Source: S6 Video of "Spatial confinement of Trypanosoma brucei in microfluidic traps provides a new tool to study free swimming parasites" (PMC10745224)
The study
The authors make PDMS chips bonded to glass coverslips, containing arrays of microscopic traps of different shapes and sizes, load them with live cultured procyclic (insect-stage) T. brucei, and film how the parasites behave in and around the traps. Each parasite has a single flagellum attached along its body; procyclic cells are about 20-25 µm long and 2.5 µm wide.

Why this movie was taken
It is one of the examples of the V-shaped design with long arms (arms 78 µm long, 44° opening), one of several geometries compared. It is a single bright-field view with no fluorescent marker; the large outlined V is the trap structure, and the space between its arms is the inside of the trap. Parasites were loaded by hand through an inlet. The clock runs from 00:00 to 00:22; the caption gives 22 s, so about 1 s per frame. There is no scale bar. The caption does not state the cell line (probably the unmodified 2913 line), trap height or objective.

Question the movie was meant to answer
How do parasites move and position themselves in and around a long-armed V-shaped trap over this period?

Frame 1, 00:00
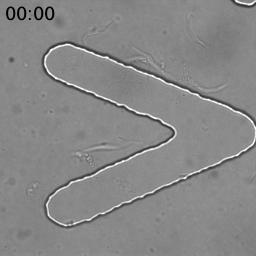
The system is a set of procyclic *Trypanosoma brucei*, the tsetse-midgut stage, swimming in medium around a V-shaped wall whose arms enclose a wedge open at one end. From other work, each cell is a slender body stiffened by a microtubule corset, with one flagellum attached along it and free at the anterior tip. Waves usually run from that tip toward the base, so the cell swims flagellum-first while its body twists and flexes; reversed, base-to-tip waves tend to turn it. At this scale viscosity dominates, so movement lasts only while the flagellum beats. The experiment asks whether walls guide, delay or hold such a swimmer, and whether the narrowing wedge retains it.

At the start, one elongated parasite lies inside the trap, near the inner wall of one arm and short of the vertex. It spans roughly 24 µm if the arm sets the scale, as expected for a procyclic cell. Granular material sits beside its outward end, possibly debris or a damaged cell. More slender cells lie outside, along the other arm: one curves against the wall, others are grouped near granular material, and fainter ones lie farther off, perhaps out of focus. A single frame cannot show which are beating, or whether the wall-side cells are swimming, stuck or resting.

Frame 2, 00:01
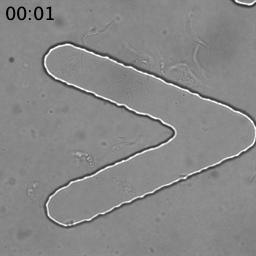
The parasites near the trap are actively swimming. Within about one second, the cell inside the wedge has gone from view and those outside the opposite arm have changed place and shape. The inside cell probably moved above or below the focal plane. Leaving the field sideways would take some 30 µm or more in one second; cultured procyclic cells average about 20 µm/s along their path [PMC9536576], so that is possible but less likely. Faint lines nearer the vertex could be its blurred body, so escape is not established.

Outside, the cell curved against the wall has left that spot, and a sharp cell has left the granules, where only a fainter curved body remains. Two bent cells now lie off the wall, about 7 and 14 µm away, probably the same individuals, each displaced by some 12-13 µm if so, though one-second sampling cannot confirm identity or resolve flagellar waves, which other work puts at many per second. So wall contact did not hold that cell.

The granular clumps stayed put as cells left, pointing to stationary debris and against flow carrying everything along. The thin filament near the arm's tip has not moved either.

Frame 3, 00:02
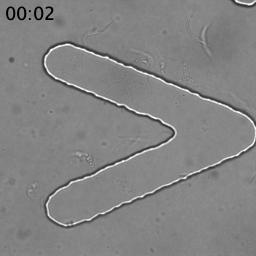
The parasites keep swimming on separate courses outside the trap. The bent cell farther from the arm now lies roughly 6-7 µm farther from the wall, if the arm sets the scale. A move of that size in one second fits ordinary flagellar propulsion, and its shallower double bend fits a body being flexed by the beat. Which end leads cannot be read.

The arched cell nearer the wall has left view. A faint line has appeared along the outer wall toward the vertex. It could be this cell, out of focus and following the wall, but that would need over 25 µm in one second, so the link is uncertain. These differing paths again argue against bulk flow.

The faint curved body beside the granules is still there and has changed its curve, so it may be a cell held there while it beats.

Inside the wedge, faint lines near the vertex have changed shape and orientation. This modestly favours a defocused, still-moving parasite there over escape. The filament by the arm's tip keeps its place and shape, so it shows no sign of beating.

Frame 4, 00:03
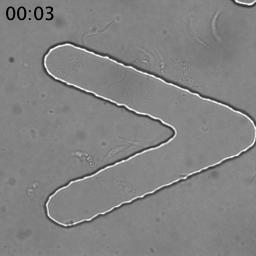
The parasite outside the trap keeps swimming away from the wall, moving about another 6 µm in one second, if the arm sets the scale. Two similar steps in roughly the same direction suggest sustained propulsion rather than thrashing in place. Its double bend has become a single shallow arc, as expected when a beating flagellum flexes the body, though the beat itself is too fast to resolve here.

Inside the wedge, a pale elongated outline now lies along the inner wall of the arm nearer the original cell, short of the vertex. This strengthens the case that a defocused parasite is still there, probably that same cell, exploring the narrowing space rather than escaping. Fainter lines lie nearer the vertex, so a second defocused cell cannot be excluded. It is too faint to tell whether the outline touches the wall.

The outer-wall line near the vertex has vanished, so wall-following there remains unsupported. The curved body beside the stationary granules again has a new curve in the same place, as a cell attached there would. The arm-tip filament stays motionless, which fits debris or a dead cell better than a living tethered one.

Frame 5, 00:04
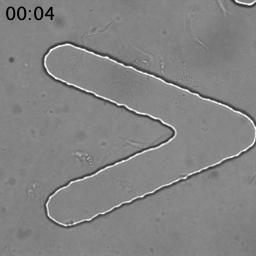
The outside parasite is still swimming away from the trap and is now leaving the field. Its body lies partly beyond the edge, near the neighbouring structure, after a further shift of roughly 7-8 µm on the arm's scale. A third consecutive step of similar size supports persistent flagellum-driven swimming, with no sign that the V wall draws this cell back.

Inside the wedge, the pale outline along the inner wall has faded, while a short oblique streak remains nearer the vertex and is slightly sharper. The defocused parasite may have moved deeper or tilted so that only part of its body is near focus. The streak overlaps lines already there at 00:03, so advance toward the vertex is not established, but a cell probably still occupies the wedge.

The arm-tip filament remains motionless. By contrast, the curved traces beside the stationary granules have changed shape again without moving away, consistent with an attached or confined cell that is still beating.

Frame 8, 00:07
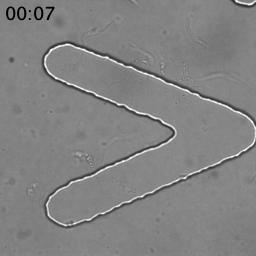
A parasite is still swimming inside the wedge, and it has now explored the space close to the vertex. At 00:05 a bent body came into focus beside the inner wall, with its inner end reaching almost into the corner. By 00:06 only faint lines remained farther out, and at 00:07 a single weak trace lies away from the wall. This supports the earlier idea of a defocused cell inside, probably the original one. The outline forks at 00:05, and its fainter limb is about as wide as the main body, too wide for a bare flagellum in focus. That suggests a second cell slightly out of focus, or one fast-beating cell caught in two poses during one exposure. The corner did not hold the body in that pose: the cell probably flexed, turned or swam out of focus, but a true reversal cannot be resolved.

Outside, the departing cell has gone, and another has swum in from the vertex side. Glimpsed at the field edge at 00:06, it now lies gently waved near the outer wall.

The curved body beside the granules keeps bending without leaving, suggesting a beating cell that is attached or confined there. The arm-tip filament does not move.

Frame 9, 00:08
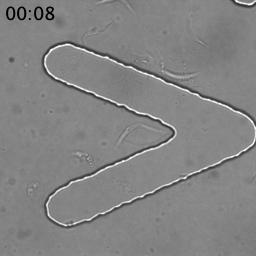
The parasite in the wedge is still there and has flexed strongly beside the vertex. The weak trace of 00:07 has become an angled body, about 20 µm along its length on the arm's scale. That fits one procyclic cell bent near its middle, and one end points into the corner, within a few micrometres of it. A bend this sharp suggests beating or turning in confined space, though wall contact and the leading end remain unclear. Its return supports continued occupancy of the wedge, not permanent trapping.

Outside, the waved cell has probably swum about 14-16 µm along the outer wall, away from the vertex, and now arches close to that wall with its front reaching the granules. The curved body by the neighbouring granules is fainter but still in its place, so the swimmer is a separate cell, and attachment or confinement remains the best reading of that body.

Another bent cell is entering from the field edge beyond this arm, while the arm-tip filament remains motionless.

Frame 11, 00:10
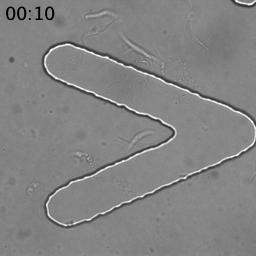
The outside parasite keeps swimming along the outer wall toward the arm's tip, reshaping its body as it goes. By 00:09 it has moved roughly 12 µm and arches over the granules, its rear end close to the wall. It looks hooked there, but part of the hook may be the attached body it overlies. By 00:10 it has shifted about another 7 µm, nearly straight and angling away. Release from this close approach suggests the wall does not hold it. Pushing off and independent steering both fit, because the beats are unresolved. The granules stay behind, again indicating stationary debris.

In the wedge, the parasite has relaxed its sharp bend into a shallow arc. Its visible inner end is farther from the corner, while its other end now lies near the opposite inner wall. Only about 10 µm of body is visible, so the rest is probably tilted out of focus. This fits turning or tilting in place more than leaving. A faint side line could be its flagellum or a second cell.

The cell entering from the field edge has advanced only a few micrometres per second, slower than its neighbour, further evidence that the parasites move independently.

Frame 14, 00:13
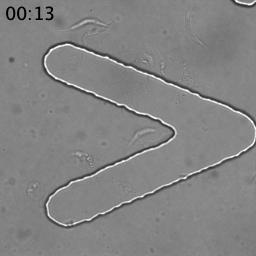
The fast outside parasite has swum past the arm's tip and out of the field, so the outer wall did not hold it. It covered roughly 14 µm by 00:11, crossing the slower bent cell, then perhaps another 15-20 µm to a faint trace near the field edge at 00:12, and was gone by 00:13. This fits sustained swimming, close to the roughly 20 µm/s average path speed reported for cultured procyclic cells [PMC9536576]. The crossing cells' identities are inferred from their continuing paths. The curved body beside the granules is visible again now the swimmer has passed, still flexing in place, so it was not carried off.

The slower cell has shifted only about 6 µm in three seconds while changing from a wave to an arch. Its thin end points past the arm's tip, probably the free anterior flagellum, which would fit slow flagellum-first movement. Its rear end overlies the motionless filament.

In the wedge, the parasite holds its shallow arc several micrometres from the vertex, with little net travel. It is lingering there, perhaps pausing or weakly adhering, but permanent capture is unproven. The side line disappeared by 00:12 while the body stayed, so flagellum or second cell remains unresolved.

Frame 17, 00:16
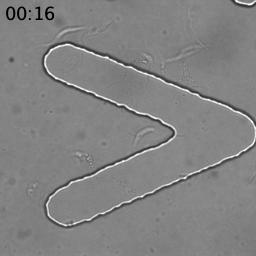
The parasite in the wedge keeps its place several micrometres from the vertex without lying inert. Its shallow arc tightens into a hook by 00:15, with the outer end drawn in, while the visible inner end stays within about a micrometre of one spot. That fits a flagellum still flexing the body without propelling it forward, perhaps because of confinement or weak adhesion at or beyond that inner end. It dims at 00:14, so a small tilt or height change may add to the shape change.

Outside, the slow cell advances about 7-8 µm, mostly after 00:14, and bends around the arm's tip with its thin end leading. This strengthens the flagellum-first reading. The motionless filament stays behind.

Another cell comes in from the field edge at 00:15. By 00:16 it lies obliquely near the wall-side granules, its visible centre having shifted about 15 µm. One end now sits near where its inner end was, so it either swam on along a turning path or pivoted about that point. Faint lines near that point were there before it arrived and belong to something else that stays in place.

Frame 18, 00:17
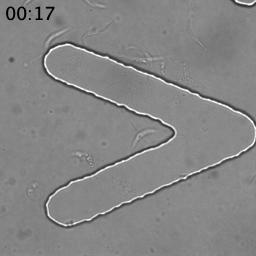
The slow outside cell is now swimming around the arm's tip with its thin end leading. It moves about 6-7 µm in one second, clearly faster than its earlier average, while its body arches around the rounded wall. This fits flagellum-first swimming with the wall steering the cell, though its own bending could produce the same curve. The motionless filament again stays behind, unchanged in shape.

The oblique cell has left its position, and a thin, nearly straight body now crosses the wall-side granules. If they are the same cell, it moved roughly 15-18 µm toward the arm's tip, ordinary for a procyclic cell. That would favour swimming on over pivoting, but a defocused neighbour could also explain it. Another parasite appears at the field edge beyond this arm.

In the wedge, the parasite keeps its place near the vertex and opens its hook slightly. A faint side line, pointing away from the wall its outer end approaches, is visible again, perhaps a flagellum or second cell. The cell is still lingering, without proof of capture.

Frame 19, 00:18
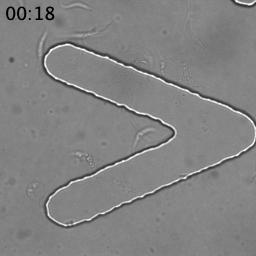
The slow outside cell keeps swimming around the arm's tip, turning toward the wedge's mouth. It has advanced about 6 µm and now lies along the rounded end, a few micrometres off it. Its course follows the curve of the wall, which supports steering by the wall, though self-generated turning remains possible. It has not yet entered the wedge.

The thin body beside the granules has gone, and a thicker, gently curved body now overlies the motionless filament. The filament's exposed part keeps its shape beneath it, so this is a separate cell. If it is the one that crossed the granules, it covered about 25 µm in one second, brisk but possible: cultured procyclic cells average about 20 µm/s [PMC9536576] and one in the fly gut reached 69 µm/s [PMC5570225]. The cell at the field edge beyond this arm has swum about 6-7 µm, arching as it goes.

In the wedge, the parasite bends slightly more sharply with both ends almost unmoved, so it is flexing without net propulsion. The faint side line persists, still unexplained.

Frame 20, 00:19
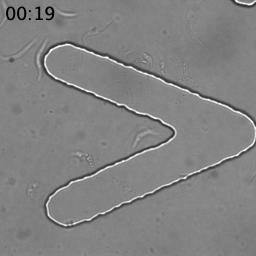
The slow parasite keeps rounding the arm's tip. Its leading end has advanced about 7-8 µm, and its rear about half that, so it now bows around the rounded end and points toward the wedge's mouth. A third step along the curve strengthens the case for steering by the wall, though it has not entered the trap.

The thicker body has left the motionless filament, which is exposed again exactly as before. A similar curved body now lies beyond the arm's tip, about 20-25 µm away. Steps of this size, made one after another along the outer wall and past the tip, fit one fast swimmer that overtook the slow cell without following the wall around. A newcomer from the field edge is still possible. The cell at the field edge has probably moved about 5 µm and reversed its bend.

In the wedge, the parasite relaxes its sharp bend into a smoother arc without net travel, so it still flexes in place. The faint side line is no longer clear.

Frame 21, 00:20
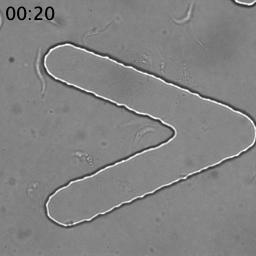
The slow parasite has swum on past the rounded arm tip to the threshold of the wedge. Its thin leading end advanced about 5-6 µm and its rear about 4 µm, while its bow unfolded into a shallow S. The front now points across the mouth rather than turning along the inner wall. This tempers my steering argument: the wall may guide the cell around the tip, but it has not yet drawn it into the trap.

In the wedge, the parasite stays near the vertex, but its arc has faded into pale, nested lines. It has probably tilted or shifted in height, as defocus would produce such outlines; beating within one exposure could add to them. Faint lines toward the opposite inner wall could be its flagellum or a second cell, so departure is not shown.

The body beyond the arm's tip has gone from its spot, consistent with a fast swimmer leaving the field or focal plane. Another hooked cell appears at the field edge near the neighbouring structure, while the filament stays motionless.

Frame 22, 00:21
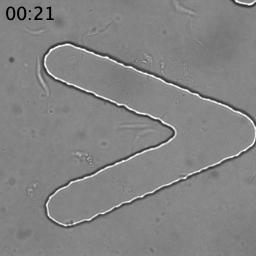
The slow parasite has nearly stalled at the mouth of the wedge and is reorienting rather than swimming on. Its leading end shifts only about 2 µm, mostly sideways toward the inside of the trap, while its rear follows by about 3-4 µm. Its S has become an arc around the arm tip, with the front aimed obliquely inward. This partly restores the steering argument I tempered at 00:20, although a flagellar bend alone could swing the front this way.

In the wedge, the faint outlines now separate into an arc near the vertex and a nearly straight trace, about 13 µm long, toward the arm this cell is rounding. Both are body-wide, and each has less than half the contrast of the sharp arc at 00:18. That fits a second defocused cell, or one beating cell caught in two poses during one exposure; a bare flagellum is unlikely. Either way, the wedge still appears occupied.

The hooked cell has flexed and moved partly out of the field, while another faint, curved cell has appeared beyond the arm's tip. The filament does not move.

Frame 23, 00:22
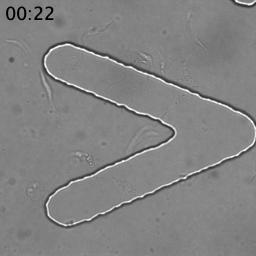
The slow parasite has resumed swimming after its brief stall at the mouth. Its rear moved about 4-5 µm past the arm tip, and the arc opened into a gentle, nearly straight wave. A thin, faint extension now leads the thicker body, supporting the flagellum-first reading. The front lies just inside the line joining the arm tips but points mainly across the mouth, diverging from the inner wall. The wall may have steered the cell around the tip, but entry is not complete.

In the wedge, the separate straight trace has gone, leaving pale, nested arcs from near the vertex toward the inner wall of the other arm. One defocused parasite that beats or tilts can account for these poses, but a second cell is not excluded.

Beyond the arm's tip, the faint curved cell has probably swum about 7-8 µm away. The body beside the outer granules is still flexing in place, while the filament has never moved. Over 22 s, cells passed or rounded the outer wall while probably one lingered near the vertex, consistent with retention but not proof of capture.

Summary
Procyclic *T. brucei* swim by beating a flagellum attached along the flexible body; at this scale they travel only while it drives them. From 00:00 to 00:04, one outside cell swam steadily away from the trap at about 6-8 µm/s and left the field. A faster one passed along the outer wall from 00:07 and left beyond the arm's tip by 00:13. Another, if linked correctly, took the same route at 00:15-00:19 in steps of about 15-25 µm/s. A slower cell, with its thin end leading, rounded that tip from 00:16 and reached the wedge's mouth at 00:20. It stalled at 00:21, then moved on at 00:22. Their separate courses past stationary granules and a motionless filament argue against bulk flow. One body beside the outer granules flexed in place throughout.

Inside the wedge, a cell present at 00:00 went out of view, and a body reappeared beside the vertex by 00:05, probably the same cell. From about 00:10 to 00:19 it flexed between arc and hook with little net travel, its visible inner end staying within about a micrometre of one spot. At 00:20-00:22 it faded into pale, multiple outlines, probably by tilting, changing height or beating during the exposure. A second cell is not excluded. One-second sampling does not resolve the beats, so wave direction was not seen.

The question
Partly answered. Outside cells kept moving: the wall did not hold the passing cell (00:07-00:13), while another curved around the arm's tip (00:16-00:20), consistent with wall steering or self-generated turning. At 00:22 that cell's front lay just inside the mouth but pointed across it, so full entry was not seen.

Inside, probably one parasite explored the wedge and then lingered several micrometres from the vertex (00:10-00:22), without being seen to leave. This fits temporary retention. Defocus leaves its identity and number uncertain, and 22 s with one trap and no open-area control cannot establish capture, its duration, or an effect of arm length. One cell also stayed in place outside the trap, so staying put is not by itself evidence for the wedge's shape.

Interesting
1. The wedge cell flexes without travelling (00:10-00:19). Confinement, weak adhesion at its inner end or alternating wave directions could cancel propulsion; in the fly gut, a confined procyclic cell swam slowly, was repeatedly halted and reversed its beat [PMC5570225]. The behaviour is fairly clear, its cause is not. High-speed imaging could reveal wave direction; comparing open areas and non-adhesive coatings would separate confinement from adhesion.

2. The slow outside cell changes pace: about 2 µm/s at 00:10-00:13, 5-7 µm/s while rounding the tip at 00:16-00:19, and a near-stall with reorientation at 00:21. This could be intrinsic run-and-turn behaviour or a response to wall curvature. Its rear end also overlay the motionless filament while it was slow (00:12-00:15), so contact drag is possible, if they lie at the same height. I am moderately sure of the change and unsure of the cause. Tracking many cells around tips of different curvature, and far from walls, would test it.

3. Two structures outside the arm behave differently. The curved body beside the granules changes shape from start to end without leaving, even as swimmers cross it, which suggests a live cell attached or confined there. The thin filament near the arm's tip does not bend or move at all, so it is more likely debris, a shed flagellum or a dead cell. Confidence in the contrast is high, in the identities low. Viability dye and a flagellar marker would help.

